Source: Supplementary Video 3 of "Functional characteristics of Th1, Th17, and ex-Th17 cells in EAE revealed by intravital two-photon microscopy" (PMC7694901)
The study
The authors grow myelin (MOG)-specific mouse T helper cells in culture, skew them towards Th1 or Th17, and transfer them into Rag2−/− mice to induce experimental autoimmune encephalomyelitis (EAE). They then study the T cells inside the inflamed central nervous system (CNS) of the living mice.

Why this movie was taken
It is one of three videos, each of a different T cell type, used to examine motility. Here the mouse received Th17-skewed cells from IL-17 reporter donors. All transferred cells express tdRFP (red); eGFP (green) marks Il17a activity, i.e. IL-17-producing cells, so red and green together look yellow to orange. Intravital two-photon imaging at the peak of disease; the exact CNS region is not stated for this movie. Single panel: a 3D view in a bounding box, smoothed and cropped in Imaris; recorded stacks were 300 × 300 × 72 µm. Scale bar 50 µm. The printed clock (h:min:s) runs from 0 to about 19 min.

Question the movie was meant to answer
How do the transferred T cells, and those producing IL-17 among them, move within the inflamed CNS tissue?

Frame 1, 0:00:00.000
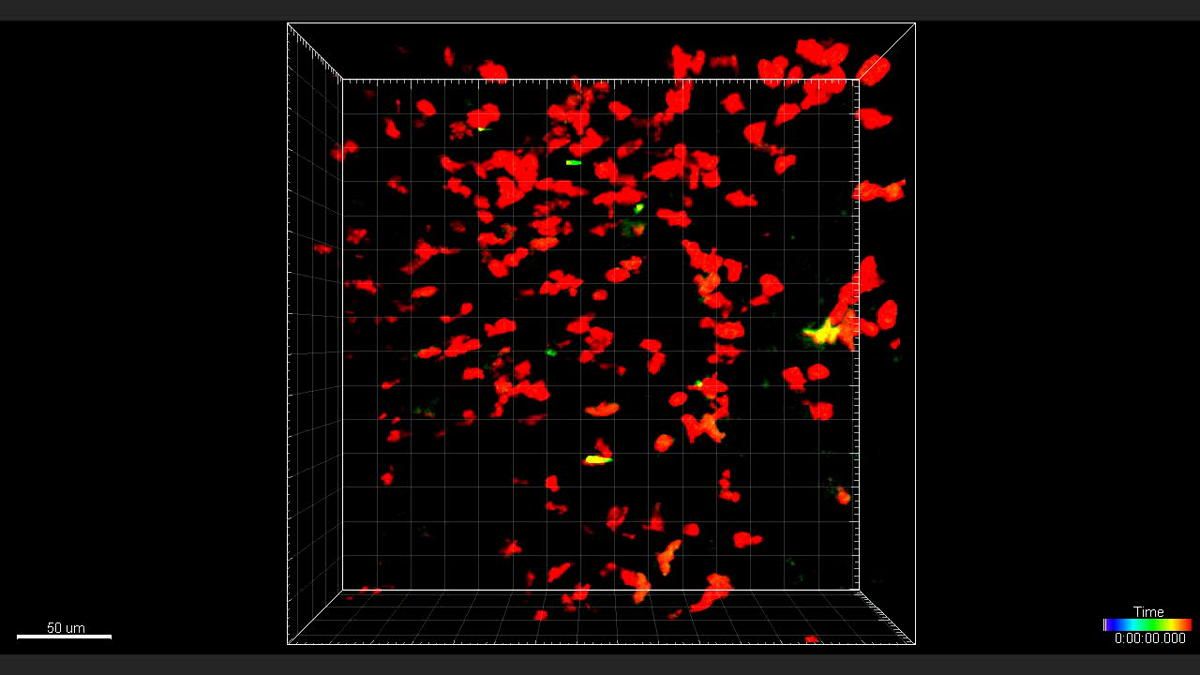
Myelin-specific T helper cells have invaded the CNS of a mouse at peak EAE. The Rag2−/− host makes no T or B cells of its own, so these transferred, Th17-skewed cells supply the adaptive attack. In EAE generally, such cells cross inflamed vessels and crawl by actin-driven amoeboid movement. They pause where phagocytes or other antigen-presenting cells display myelin peptide, and receptor signalling there can sustain cytokine release. IL-17 in turn prompts glia and endothelium to recruit more leukocytes. The movie asks how these cells move, and whether those with active Il17a move differently.

The infiltrate is already dense, with well over a hundred tdRFP-positive cells, crowded in some areas and sparse in others. Rounded cells lie beside elongated and irregular ones, a mix expected if some are crawling and others paused, though one frame cannot show movement. A loose file of cells may follow a vessel or tissue tract, but neither is labelled.

Few cells carry clear eGFP with tdRFP; the brightest is a branched cell touching a cluster. Most therefore show little Il17a activity now: some may be ex-Th17 cells, others may never have switched it on. Small specks with eGFP signal but little tdRFP are probably fragments or autofluorescence rather than whole T cells.

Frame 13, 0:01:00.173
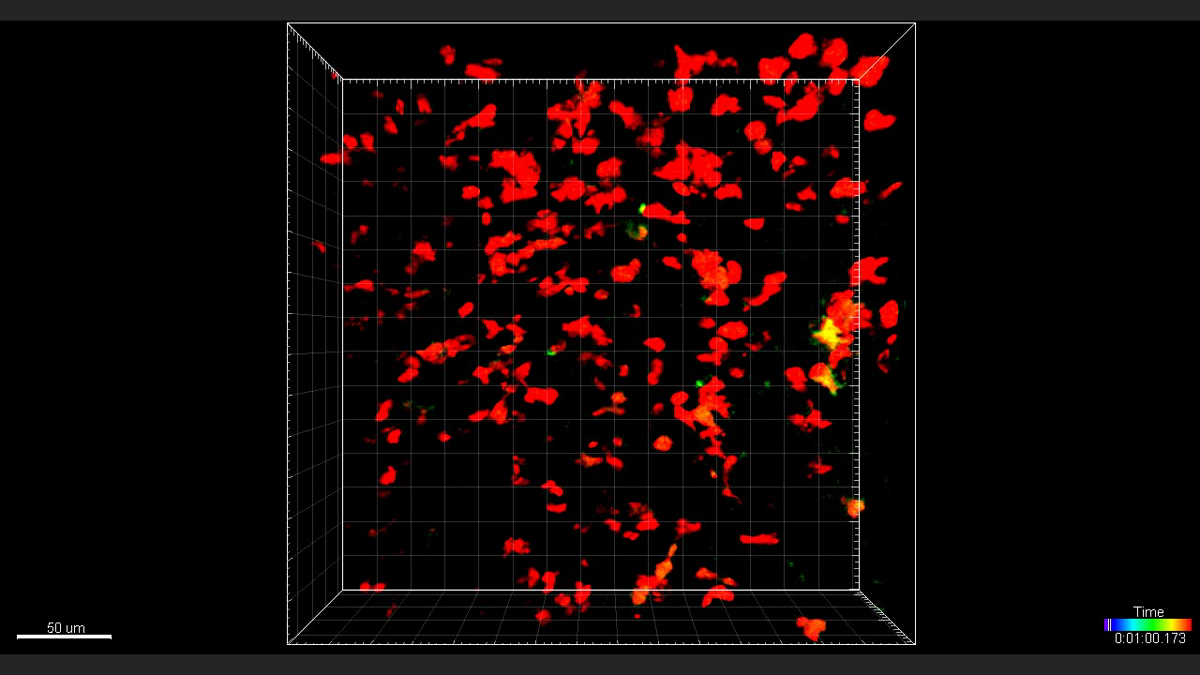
The T cells are actively crawling, and many have changed position or outline within one minute. The tissue itself has barely shifted, because several small eGFP specks hold their places while the tdRFP-positive cells rearrange around them. Those fixed specks support fragments or autofluorescence over motile T cells. Motility is uneven: some cells stretch or move about a cell length, while others, including a rounded cell with weak eGFP, stay put.

The brightest eGFP-positive cell keeps its place against the cluster but pulls its branches into a more compact star. It is probably remodelling its actin cortex while held by a contact, though no antigen-presenting cell is labelled. A second eGFP-positive cell now lies just below it. Transcription and eGFP maturation take far longer than a minute, so it probably crawled in or was uncovered rather than newly switching on Il17a. Similarly, the flat, bright eGFP streaks have vanished, perhaps objects crossing the scan quickly.

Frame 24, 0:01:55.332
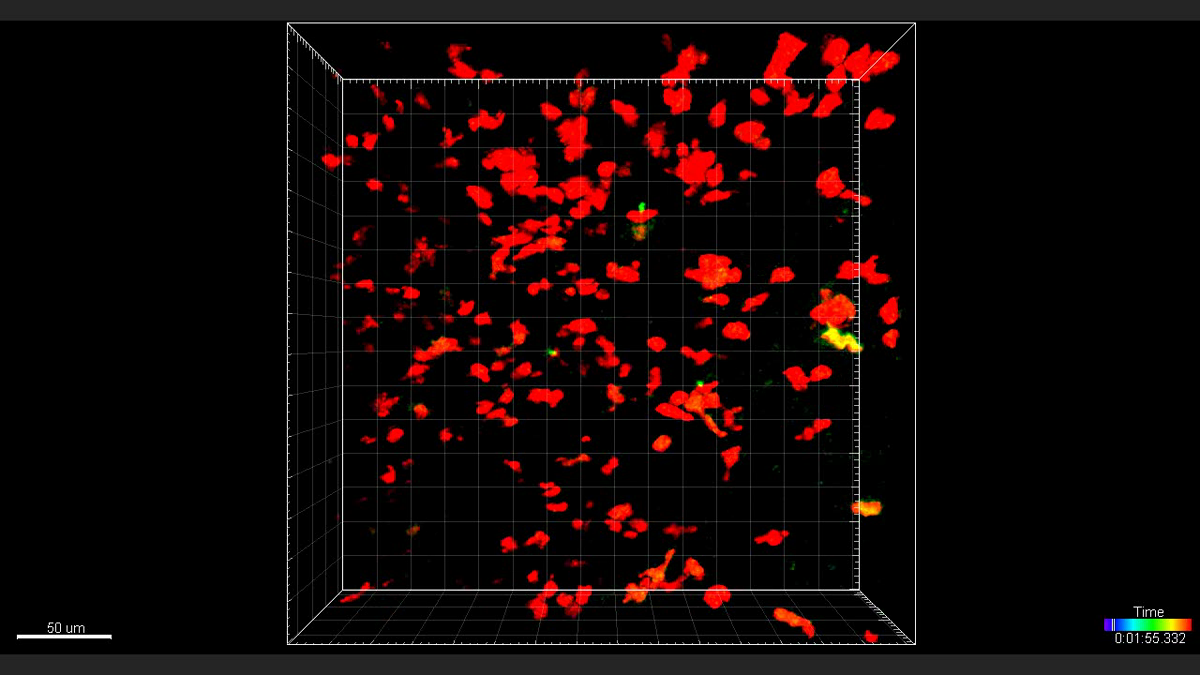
The T cells keep patrolling in a stop-and-go fashion, and the IL-17 producers take part. Within 55 seconds, the two eGFP-bright cells beside the cluster give way to one stretched, wavy cell about 20 µm long. The lower cell may have crawled up against its neighbour or left the volume; the gap in time leaves their identities uncertain. The earlier idea that a contact holds the upper cell is therefore weaker, because it may be sliding along the cluster. Another eGFP-positive cell, lower at the same margin, also lengthens and shifts by several micrometres, whereas the rounded, weakly eGFP-positive cell is still parked. Active Il17a thus appears compatible with both crawling and pausing.

Many tdRFP-only cells have changed places, but several large clusters persist, and two now look more compact. T cells probably gather there around unlabelled antigen-presenting cells, though phagocytes that have swallowed tdRFP-positive material could look similar.

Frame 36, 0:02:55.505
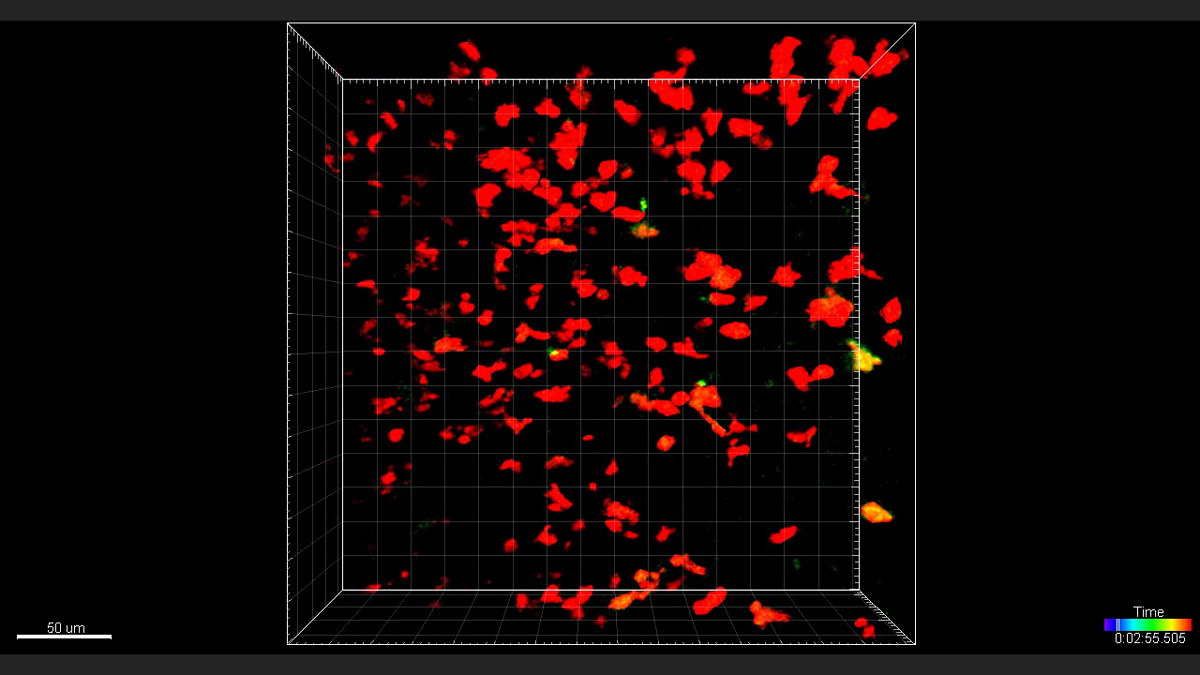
The brightest IL-17 producer has let go of the cluster and crawled away, moving roughly 15 µm within a minute. A clear gap now separates them, so its contact was brief. Its broad end leads and a narrow tail points back toward the cluster, as expected of an amoeboid T cell pushing an actin-rich front and retracting its uropod. The eGFP-positive cell further along that margin moves about half as far, while the rounded, weakly eGFP-positive cell barely shifts. Il17a activity therefore does not set a single speed.

The clusters also behave differently. One near the top has loosened into separate tdRFP-positive cells, which favours a temporary T-cell gathering there over one swollen phagocyte. The cluster the IL-17 producer left stays intact, as does the body with a long process, so stable contacts or tdRFP-laden phagocytes remain possible. A fixed eGFP speck now overlaps a tdRFP-positive cell, probably one passing by rather than switching on Il17a.

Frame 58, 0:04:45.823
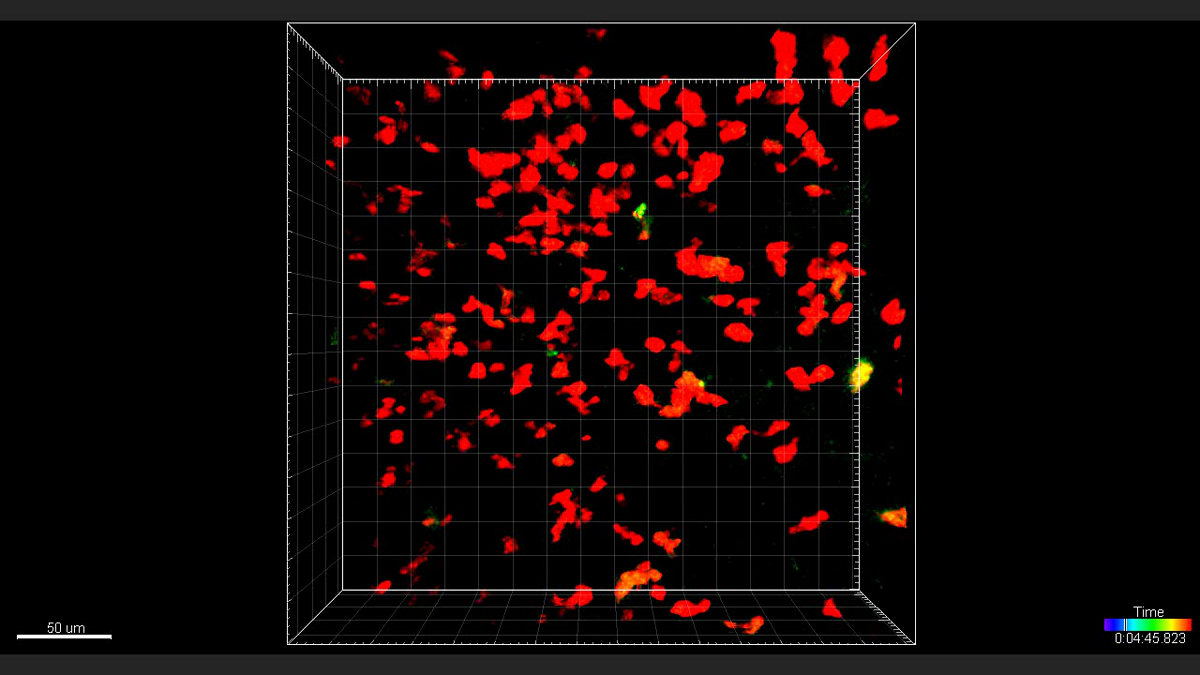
The IL-17 producers keep switching between pausing and crawling. The brightest one, having left the cluster, stays put for about a minute while reshaping its protrusions, then shifts roughly 7 µm and rounds up. Its neighbour along the margin shows the crawling cycle more plainly: it stretches into a thin shape, then shortens as its rear is drawn in behind the advancing front, probably by myosin contraction. It now meets the edge of the imaged volume, so its full length is unknown.

The rounded, weakly eGFP-positive cell holds its place, but its outline has shrunk to about half the area it had two minutes ago. It is probably slipping in depth toward the edge of the imaged volume or breaking down; the movie cannot say which.

The cluster that the brightest cell left has since loosened into separate cells, including a long one with weak eGFP. This makes a temporary T-cell gathering likelier there than one laden phagocyte. The body with the long process has also lost it, so that feature was not stable.

The tdRFP-positive cell overlapping a fixed eGFP speck has moved on without it, supporting passage rather than Il17a activation. A higher eGFP speck brightens and nears a weakly eGFP-positive cell, so not every speck is inert debris.

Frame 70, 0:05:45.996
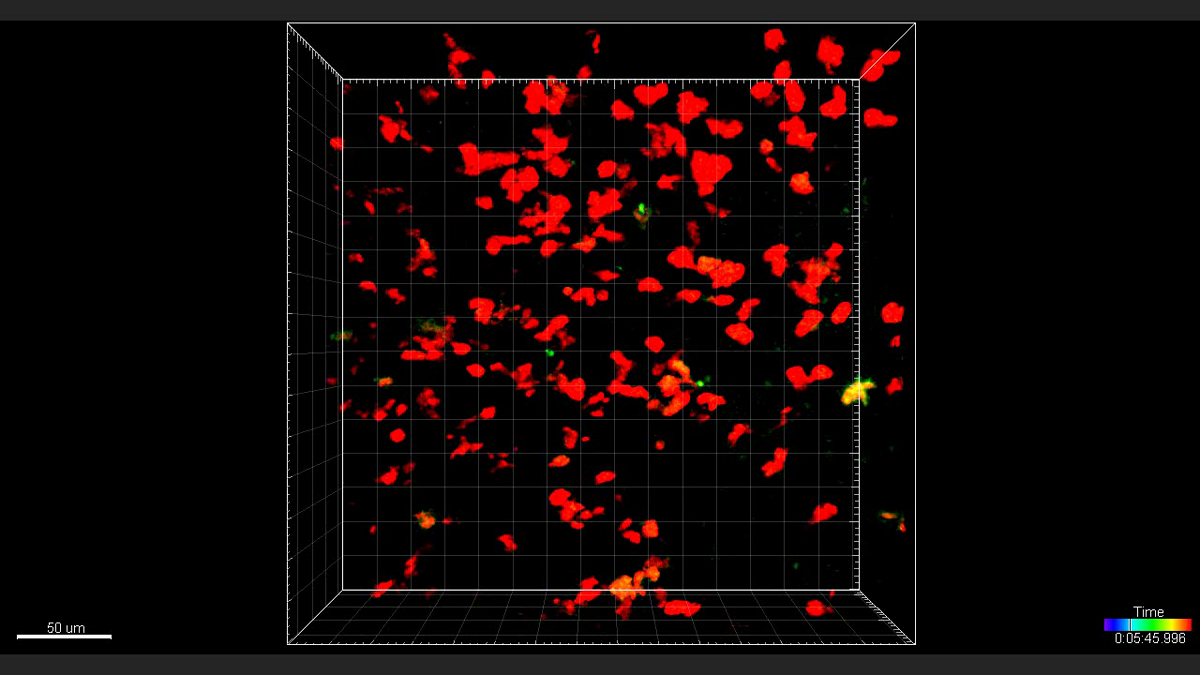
The IL-17 producers keep crawling and reshaping, but each at its own pace. The brightest one leaves its rounded state, shifts roughly 9 µm and puts out several blunt protrusions. It is probably building competing actin-rich fronts as it probes for a new direction. Its neighbour along the margin shrinks to a thin remnant at the volume's edge, most likely because it is crawling out of the imaged space; eGFP loss is unlikely, since tdRFP fades with it. The rounded, weakly eGFP-positive cell stays in place but keeps shrinking, to about a quarter of its first area, so it is no longer a clean example of a parked cell.

Many tdRFP-only cells move or change shape too, while others, including one touching pair, hold still, so pausing is not tied to Il17a activity. One tdRFP-only cell crawls toward the same stretch of margin as the departing IL-17 producer, at about 7 µm per minute since the movie began. A mixed cluster loosens, uncovering a fixed eGFP speck as a T cell slides off it. The higher speck also holds its place and dims as its weakly tdRFP-positive neighbour fades, so its earlier brightening is weak evidence that it was alive; cell overlap probably explains it.

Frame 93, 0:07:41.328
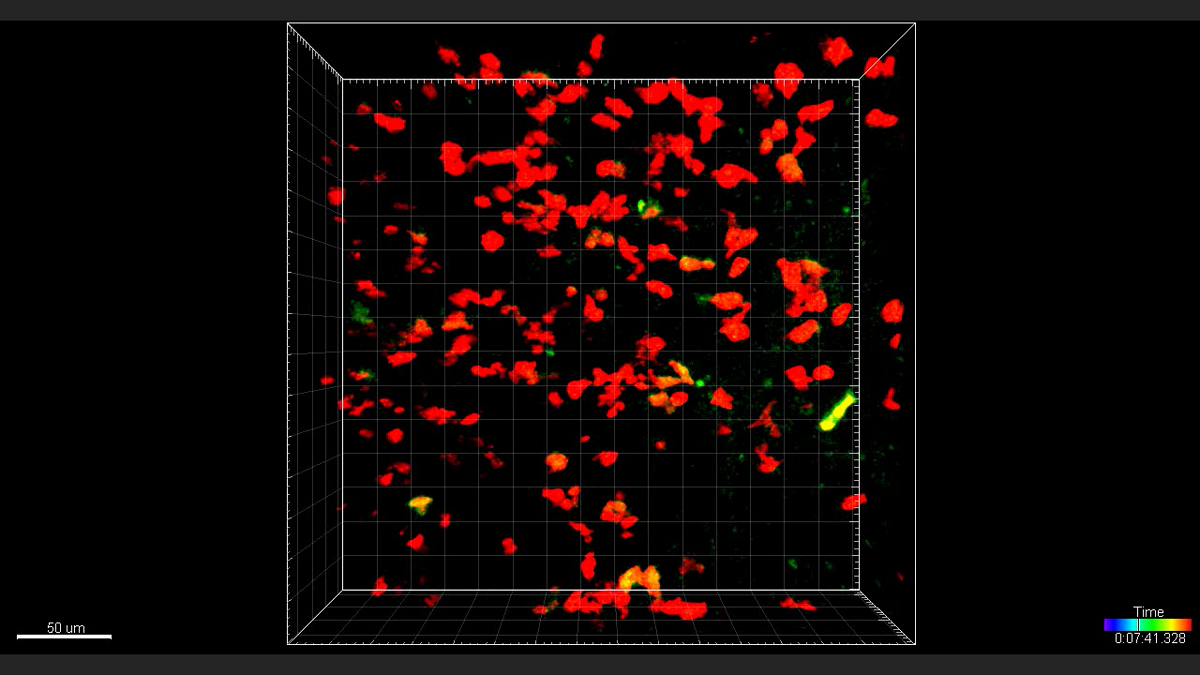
The brightest IL-17 producer ends its probing and commits to one axis. It first keeps its branches and edges over by about 5 µm, then becomes a smooth rod roughly 25 µm long and covers about 10 µm in the next minute, ending with its centre about 15 µm from where it began. One actin-rich front has probably outcompeted the others, though a narrow tissue path could also mould this shape. A new volume is recorded only about once a minute, so these are mean speeds that miss shorter pauses.

The neighbour along the margin is no longer visible, fitting exit from the volume, and a tdRFP-only cell is now crawling toward the same stretch of margin. In the crowded upper area, a large compact tdRFP-positive body opens into separate, elongated cells, again favouring a transient T-cell gathering over a laden phagocyte. The group nearer the margin remains dense.

Many cells now show more eGFP, but eGFP-channel speckle between them also rises about three- to fourfold in a single volume, so changed detection is likelier than sudden, widespread Il17a induction.

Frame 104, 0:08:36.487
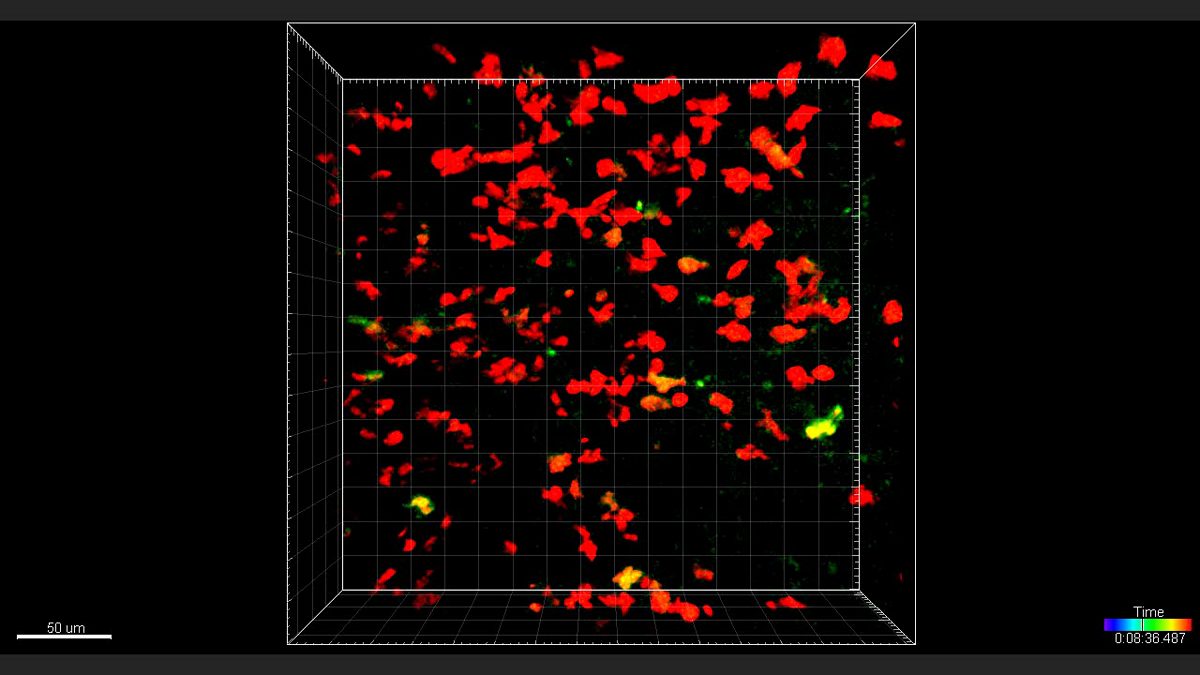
The brightest IL-17 producer completes the crawling step that its rod shape had set up, now moving inward from the volume's margin. Its cell body swells at the inner end, which advances by roughly 9 µm, while the outer half shrinks to a narrow, hooked tail; its centre of mass moves about 12 µm in under a minute, one of its faster steps. This fits an actin-rich front pulling ahead while myosin contraction squeezes the rear forward.

Other cells with eGFP use different modes. A branched one in the central group draws in its upper arm while barely moving, a rounded one below centre holds its place, and another near the lower left only reshapes. The rounded, weakly positive cell followed from the start has almost faded from view, so it can no longer count as parked. Cells with active Il17a can evidently either crawl or sit still.

The dense group near the margin opens a gap at its centre but holds together, suggesting several T cells rearranging around a shared site, possibly an unlabelled antigen-presenting cell. Beside one fixed eGFP speck, the tdRFP signal of a neighbouring cell largely disappears while the speck remains, again separating specks from crawling T cells.

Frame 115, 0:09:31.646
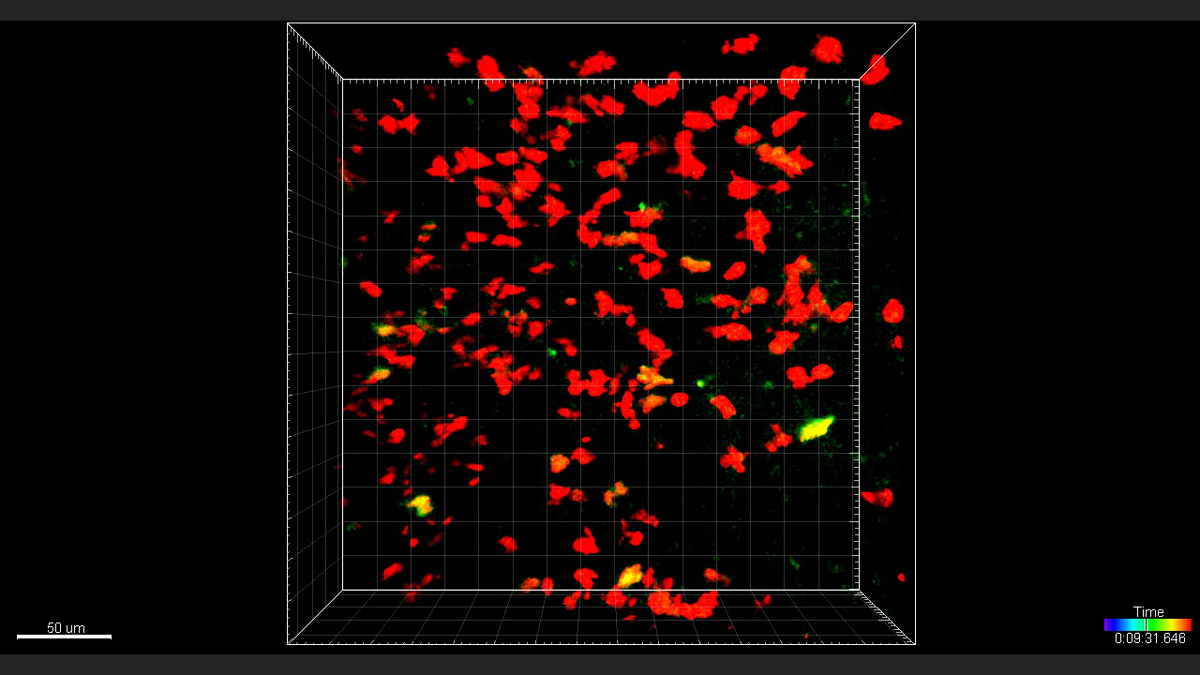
The brightest IL-17 producer finishes its step by drawing in its rear: the hooked tail it trailed toward the volume's margin is gone, and the cell is now a compact lozenge. The trailing end comes in by roughly 7 µm while the inner end gains only 2–3 µm, so most of this change is retraction, probably myosin-driven. Its centre moves only about 2 µm, after roughly 12 µm in the minute before, which is stop-and-go crawling in one cell.

A weakly eGFP-positive cell in the upper centre apparently stretches from rounded to an 18 µm rod, while the branched central cell and the lower-left one mainly reshape, so IL-17 producers still span the motility range.

Nearby, a branched, joined tdRFP-positive mass and a long file both break into separate cells, showing they were crawling T cells in passing contact. The dense group near the margin instead refills its gap, consistent with cells rearranging around a persistent site. Two isolated eGFP specks hold still throughout.

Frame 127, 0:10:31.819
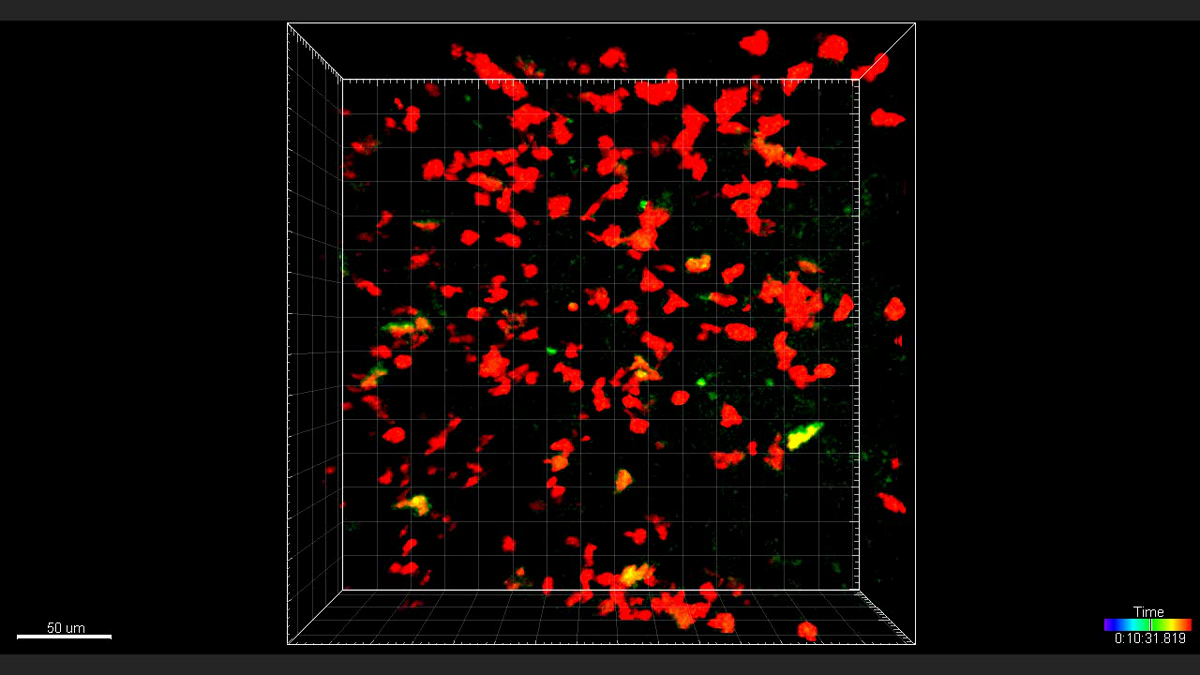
The brightest IL-17 producer keeps its polarity and starts a second step along the same axis, heading inward. Its inner end advances by about 9 µm and its narrower outer end follows by about 6 µm, so front and rear are now working almost together, probably through coupled actin protrusion and myosin-driven retraction. Its centre covers about 9 µm in the minute, so the near-stop before it was brief.

Other cells with eGFP vary as before. The lower-left one stays put, a rod-shaped one above centre shortens in place, and a branched one below centre becomes compact while shifting roughly 8 µm.

The dense tdRFP-positive group near the margin packs into a tighter, spiky mass, while a weakly eGFP-positive cell now sits apart at its upper edge. That strengthens the case for a persistent gathering site, although no antigen-presenting cell is labelled. A second gathering, at the bottom of the volume, has begun to fill: tdRFP-positive area there rises by more than a third in this minute, because cells are arriving from nearby or from outside the volume. By contrast, joined cells in the central group separate, and the curved file in the upper centre breaks up, leaving a new clump beside a fixed eGFP speck.

